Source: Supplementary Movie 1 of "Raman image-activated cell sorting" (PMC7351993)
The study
The authors build a microfluidic machine that takes label-free stimulated Raman scattering (SRS) images of single flowing cells or particles, analyses each image in real time, and triggers an on-chip sorter.

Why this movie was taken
It belongs to the basic performance test with polymer particles; no cells are present. The sample is a mixture of 6-µm polystyrene and 5-µm PMMA particles (about 1:1.5), with PMMA as the target, at a nominal throughput of about 50 events per second. The single greyscale view comes from a high-speed CMOS camera monitoring the chip; it is not an SRS image and grey level does not report chemistry. The view is probably the sort point, where the main channel meets a three-branch junction and two piezo-driven membrane pumps can produce brief local flow across the stream (not labelled in the frames). Main channel cross-section 200 × 200 µm; stated flow speed 0.04 m/s. The printed clock runs from 0.000 to 133.325 ms over 400 frames, about 0.33 ms apart. No scale bar.

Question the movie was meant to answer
How do individual particles travel through this region, and do their paths differ from one another?

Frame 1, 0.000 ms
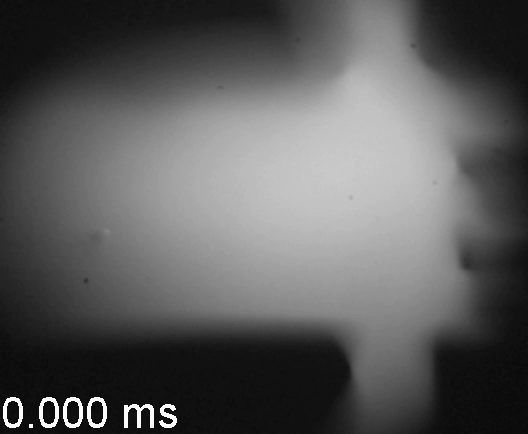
The system is a stream of polymer beads, with no cells, passing through what is probably the sort point of the chip. One wide channel, presumably carrying fluid from the left, is crossed by two narrower side passages that probably lead to the membrane pumps. Just beyond, two wall tips split the outflow into three branches. At 0.04 m/s in a 200-µm channel the Reynolds number is only about 8, so flow should be laminar: an undisturbed bead keeps to its streamline, and its lateral position on arrival decides which branch it enters. A brief push from one pump and pull from the other would shift the local fluid, and any bead in it, sideways. Upstream, the SRS image should decide which beads get that push, with PMMA as the target; the movie tests whether bead paths actually diverge here.

For now the junction appears quiet, though one frame cannot show flow or pump action. A paired light-and-dark spot in the upstream part of the channel may be a refracting bead; the compact dark specks could be beads or fixed debris, and only movement will tell. Neither can be called polystyrene or PMMA from grey level. At about 50 events per second, roughly six or seven beads should pass in 133 ms.

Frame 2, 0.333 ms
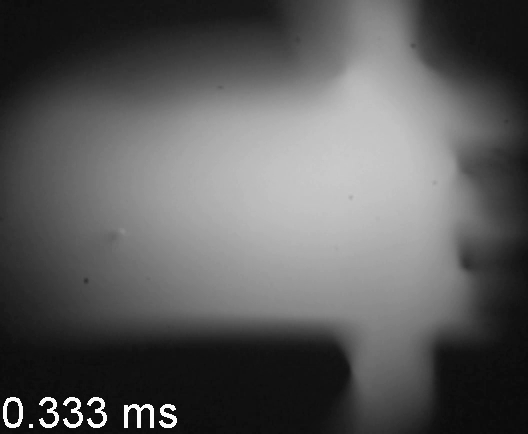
The fluid is carrying one bead downstream: the light-and-dark spot has advanced toward the junction, which confirms it as a moving particle and confirms the flow direction. If the lit channel is the 200-µm main channel, the bead covered roughly 13 µm in 0.33 ms, or about 0.04 m/s, matching the stated flow speed. That is what a micrometre-scale bead should do, because drag dominates its inertia and it simply moves with the surrounding liquid.

Its path runs along the channel with no measurable sideways shift, so it shows no sign of a pump push, as expected while it is still well upstream of the side passages. The compact dark specks have not moved, so they are probably debris stuck to the chip or optics rather than flowing beads. At this speed the bead should reach the crossing in about 5 ms; if left undisturbed, its lateral position points toward the middle branch.

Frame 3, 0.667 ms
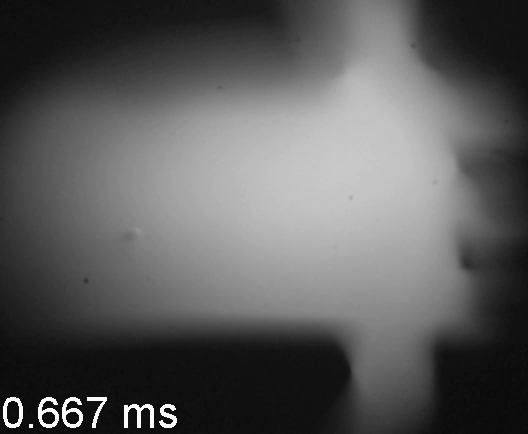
The flow is still carrying the same bead steadily toward the junction. Over this 0.33 ms, it advanced by about as much as in the previous interval, roughly 13-14 µm or 0.04 m/s if the lit channel is 200 µm wide. It shows no clear sideways shift, so it is still following a straight streamline, as expected for a small bead in steady laminar flow.

This steadiness does not rule out pump action. A balanced push and pull across the stream should disturb mainly the fluid in and near the crossing, fading within about a channel width upstream. The bead is still some 170 µm short of the crossing, and no other moving bead there reveals the local flow. It should arrive in about 4 ms, in line with the earlier estimate. Only then can its path show whether it is deflected; its straight approach says nothing about its polymer identity or the sort decision.

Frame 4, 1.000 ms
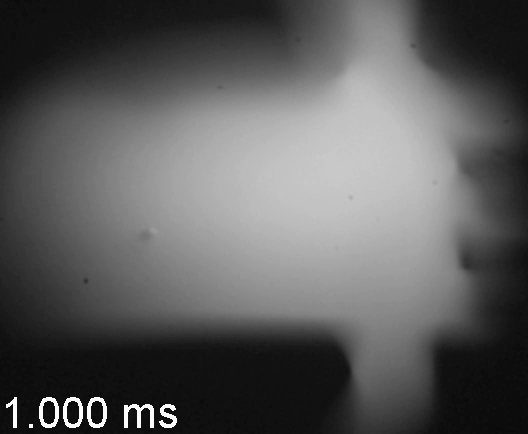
The flow is still carrying the bead at a constant pace. It moved another 13 µm or so toward the junction, again close to 0.04 m/s on the assumed 200-µm scale, with no sideways shift beyond measurement error. Three equal steps in a row suggest that neither the main flow nor the bead's streamline is changing, so this stretch gives a baseline for judging any later deflection. The bead is now roughly 160 µm short of the crossing, about 4 ms away, and no pump action can be inferred.

The speed also invites a caution. Laminar flow in a square duct runs about twice as fast at the centre as on average, and this bead is not far from the midline. The match therefore suggests that 0.04 m/s is the speed of the particles rather than the mean flow, unless the bead lies off-centre in depth, which this view cannot show.

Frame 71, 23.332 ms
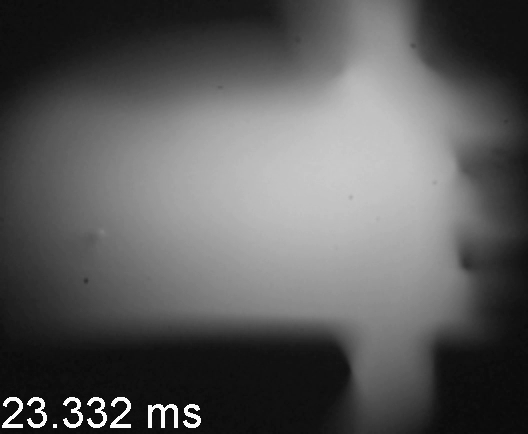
The main flow has carried the first bead straight through the junction and out by the middle branch, and a second bead now follows on the same streamline. The first bead reached the crossing at about 5.3 ms, crossed it at an unchanged pace of about 0.04 m/s with only a micrometre or so of sideways drift, and passed between the two wall tips by about 8.7 ms. That is the path of an undisturbed bead, so it gives the baseline for judging any later deflection and shows that neither pump moved the fluid while it crossed.

The second bead entered about 1.7 ms ago and moves straight at about 13 µm per 0.33 ms. Its lateral position matches the first bead's to within a micrometre or two, so focusing upstream probably sets a common lane; this type of sorter combines hydrodynamic and acoustic focusing to line particles up (PMC11145634). The two beads are about 23 ms apart with none between, or about 43 per second, close to the nominal 50. The two are about equally strong in contrast at the same place in the channel, so nothing yet separates them by type.

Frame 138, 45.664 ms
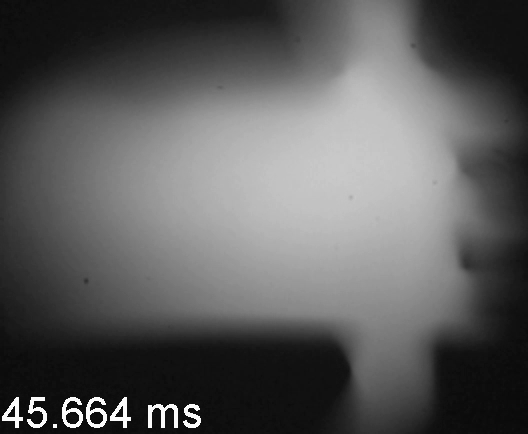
The approach channel and crossing are between beads, and the second bead has left by the same route as the first. It reached the crossing near 28.5 ms, went through without a sideways jump, and passed between the wall tips into the middle branch by about 32 ms. Two undeflected beads therefore trace nearly the same line through the junction, within a micrometre or two of each other, as steady laminar flow should make them do.

No bead has entered in the 13 ms since. At around 50 events per second beads arrive about 20 ms apart on average, and each takes roughly 10 ms to cross the view, so an empty channel is expected much of the time and does not mean that flow has stopped. With no bead to trace the fluid, flow cannot be followed now, but the side passages and walls look as they did at the start, so there is no sign of a pump stroke.

The compact dark specks have stayed in place for over 45 ms, which makes attached debris or dirt on the optics much likelier than flowing beads. Both beads so far took the middle branch, so no divergence has yet been seen.

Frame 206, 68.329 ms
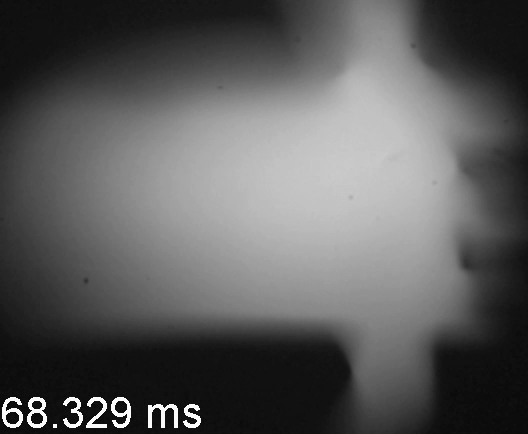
The fluid in the crossing has just jumped sideways and carried a bead off the path that both earlier beads followed. This third bead, the first since 32 ms, entered near 60.3 ms in the shared lane and ran straight until about 66.7 ms, some 20-30 µm short of the crossing. Within the next 1 ms it shifted about 55 µm toward the left-hand side passage (looking downstream), at up to about 0.07 m/s, while still advancing at its usual pace. The jump then ended; over the last 0.67 ms the bead moved only about 8 µm further sideways.

Steady laminar flow would not do this, and the first two beads crossed the same place straight. A stroke pushing from the right-hand pump, with the left-hand one probably pulling, is the likely cause: as the bead jumps, a faint change in refraction appears in the right-hand passage and begins to extend into the crossing, as if fluid were coming out of it. This sorter type uses two membranes in push-pull (PMC11145634).

The bead is now level with the wall tip between the middle and left-hand outer branches, so its exit is not yet settled. In the approach its shadow was about a third weaker than the first two beads' at the same point. A smaller bead of lower refractive index, such as the target PMMA, would look so, but depth could also matter and this view does not report chemistry.

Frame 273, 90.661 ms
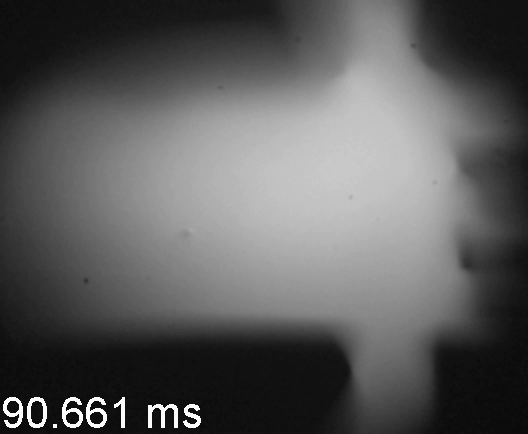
The main flow has carried the deflected bead out by the left-hand outer branch, and another bead now approaches undisturbed. After its jump the deflected bead drifted forward on its new streamline, passed outside the wall tip at about 70.3 ms and left near 72 ms. A sideways shift of some 55 µm in the crossing was thus enough to change its branch, because the fluid beyond carries it along whichever streamline it was left on.

Meanwhile a faint plume of differently refracting fluid came out of the right-hand passage and bent downstream, strongest around 69-70 ms and fading over several milliseconds. That supports a push from that side. The bead showed no matching return jump, and a weaker optical change in the right-hand passage and along the neighbouring wall still persists more than 20 ms later. The pump has probably made a single stroke and stayed there, rather than springing back.

The new bead trails the deflected one by about 27 ms and advances about 13 µm per 0.33 ms with no measurable sideways shift, so the approach flow itself has recovered. It lies in the common lane, some 20-25 µm to the right of the midline, and is about 140 µm short of the crossing, 3-4 ms away. Its shadow is as weak as the deflected bead's, so it may be of the same type.

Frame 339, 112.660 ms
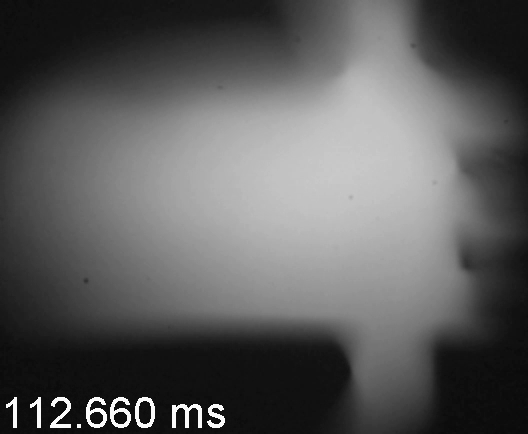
The junction is again between beads, after a second sideways stroke sent the last bead the opposite way. That bead ran straight until about 93.3 ms, then shifted some 65 µm toward the right-hand side passage in about 1.3 ms, and passed outside the other wall tip into the right-hand outer branch at about 96-97 ms. It had approached in the same lane and at the same speed as the bead that went left, so the direction was set by the fluid in the crossing and not by where the bead started.

Both deflections began when the bead was at nearly the same place, 20-30 µm before the crossing. Repetition at a fixed place on the lane is what a trigger timed to each bead's transit would produce, although the trigger itself is not visible here.

The weak optical change left in the right-hand passage and nearby wall since the first stroke disappeared as this bead jumped. The two strokes therefore look like the two halves of one cycle: the pumps probably pushed one way for the first bead, held, and moved back for the second. Such a scheme would let each stroke sort one bead, into alternate outer branches, without a return pulse that could disturb a neighbour. No bead has been seen since about 98 ms, which is ordinary at this arrival rate.

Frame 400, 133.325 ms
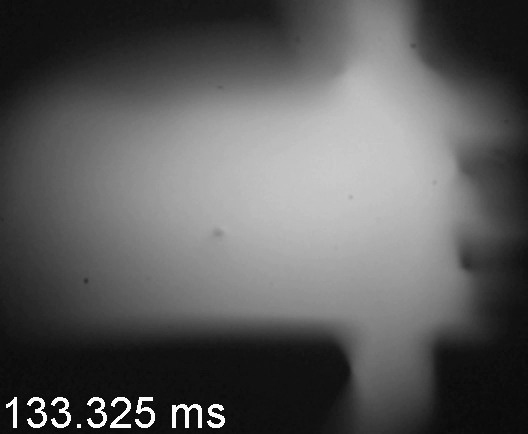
The main flow is carrying another bead down the common lane as the movie ends, after a bead that crossed the junction without being pushed. That fifth bead entered at about 117.7 ms, reached the crossing near 124.5 ms and passed straight into the middle branch by about 128 ms, along the line taken by the first two beads. The pumps can thus leave a bead alone after two strokes, and the undisturbed route is unchanged.

The sixth bead entered about 4.3 ms ago and still moves at about 0.04 m/s, 20-25 µm off the midline, with no measurable sideways shift. It is about 110 µm short of the crossing, nearly 3 ms away, so its outcome falls beyond the recording.

All six beads share one lane to within a micrometre or two. Three went straight into the middle branch and two were carried into opposite outer branches, so path differences arise in the crossing. The beads also fall into two groups by shadow strength: the first, second and sixth are stronger, the third, fourth and fifth weaker. Both deflected beads belong to the weaker group, which would suit smaller, less refractive PMMA, but the fifth also belongs to it and was not deflected. It may be a target that was missed, or contrast may not identify type, so sorting accuracy remains unconfirmed.

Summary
The system carries polymer beads, with no cells, through what is probably the sort point. Six beads enter singly over 133 ms, about 45 per second, in one lane and at about 0.04 m/s on the assumed 200-µm channel scale. The first crosses at 5-9 ms and the second at 28-32 ms, both straight into the middle branch. The third runs straight until about 66.7 ms, then shifts about 55 µm toward the left-hand side passage (looking downstream) in 1 ms and leaves by the left-hand outer branch near 72 ms. As it jumps, a faint plume comes out of the right-hand passage, as expected if that pump pushed. The fourth bead shifts about 65 µm the other way from about 93.3 ms and leaves by the right-hand outer branch near 97 ms. The fifth goes straight into the middle branch by about 128 ms, and the sixth is still approaching at the end. The kymograph samples only dark chip and the printed clock, so it adds nothing about flow.

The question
Largely yes. Individual beads travel down a shared lane at constant speed, and their paths diverge only at the crossing: three go straight to the middle branch, two are carried to opposite outer branches. Both deflections begin at nearly the same place, 20-30 µm before the crossing, and are over in about 1 ms, while the unpushed beads pass there straight. That points to brief fluid strokes timed to individual beads, not to different starting positions or a drifting stream. The movie does not show polymer identity, the SRS image or the trigger, so correct selection and accuracy remain unconfirmed.

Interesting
First, beads keep their lane, about 20-25 µm off the midline, to within a micrometre or two. Upstream hydrodynamic and acoustic focusing, described for this sorter type (PMC11145634), probably sets it; unequal side flows might explain the offset. The lane is certain; the cause of its offset is not. Changing the sheath-flow balance would test it.

Second, the two strokes look like halves of one cycle. A weak optical change in the right-hand passage appears with the first stroke, persists for about 27 ms and vanishes with the second, opposite one. The pumps may therefore step and hold, alternating outer branches. Two strokes are few, so confidence is moderate; a longer recording with the pump voltage would settle it. If so, cells could follow closely without meeting a return pulse.

Third, the beads form two groups by shadow strength. Both deflected beads are in the weaker group, as smaller, less refractive PMMA might be, but so is the undeflected fifth bead, which might be a missed target. Confidence is low, since depth could also alter contrast. Matching each bead to its SRS image would decide.

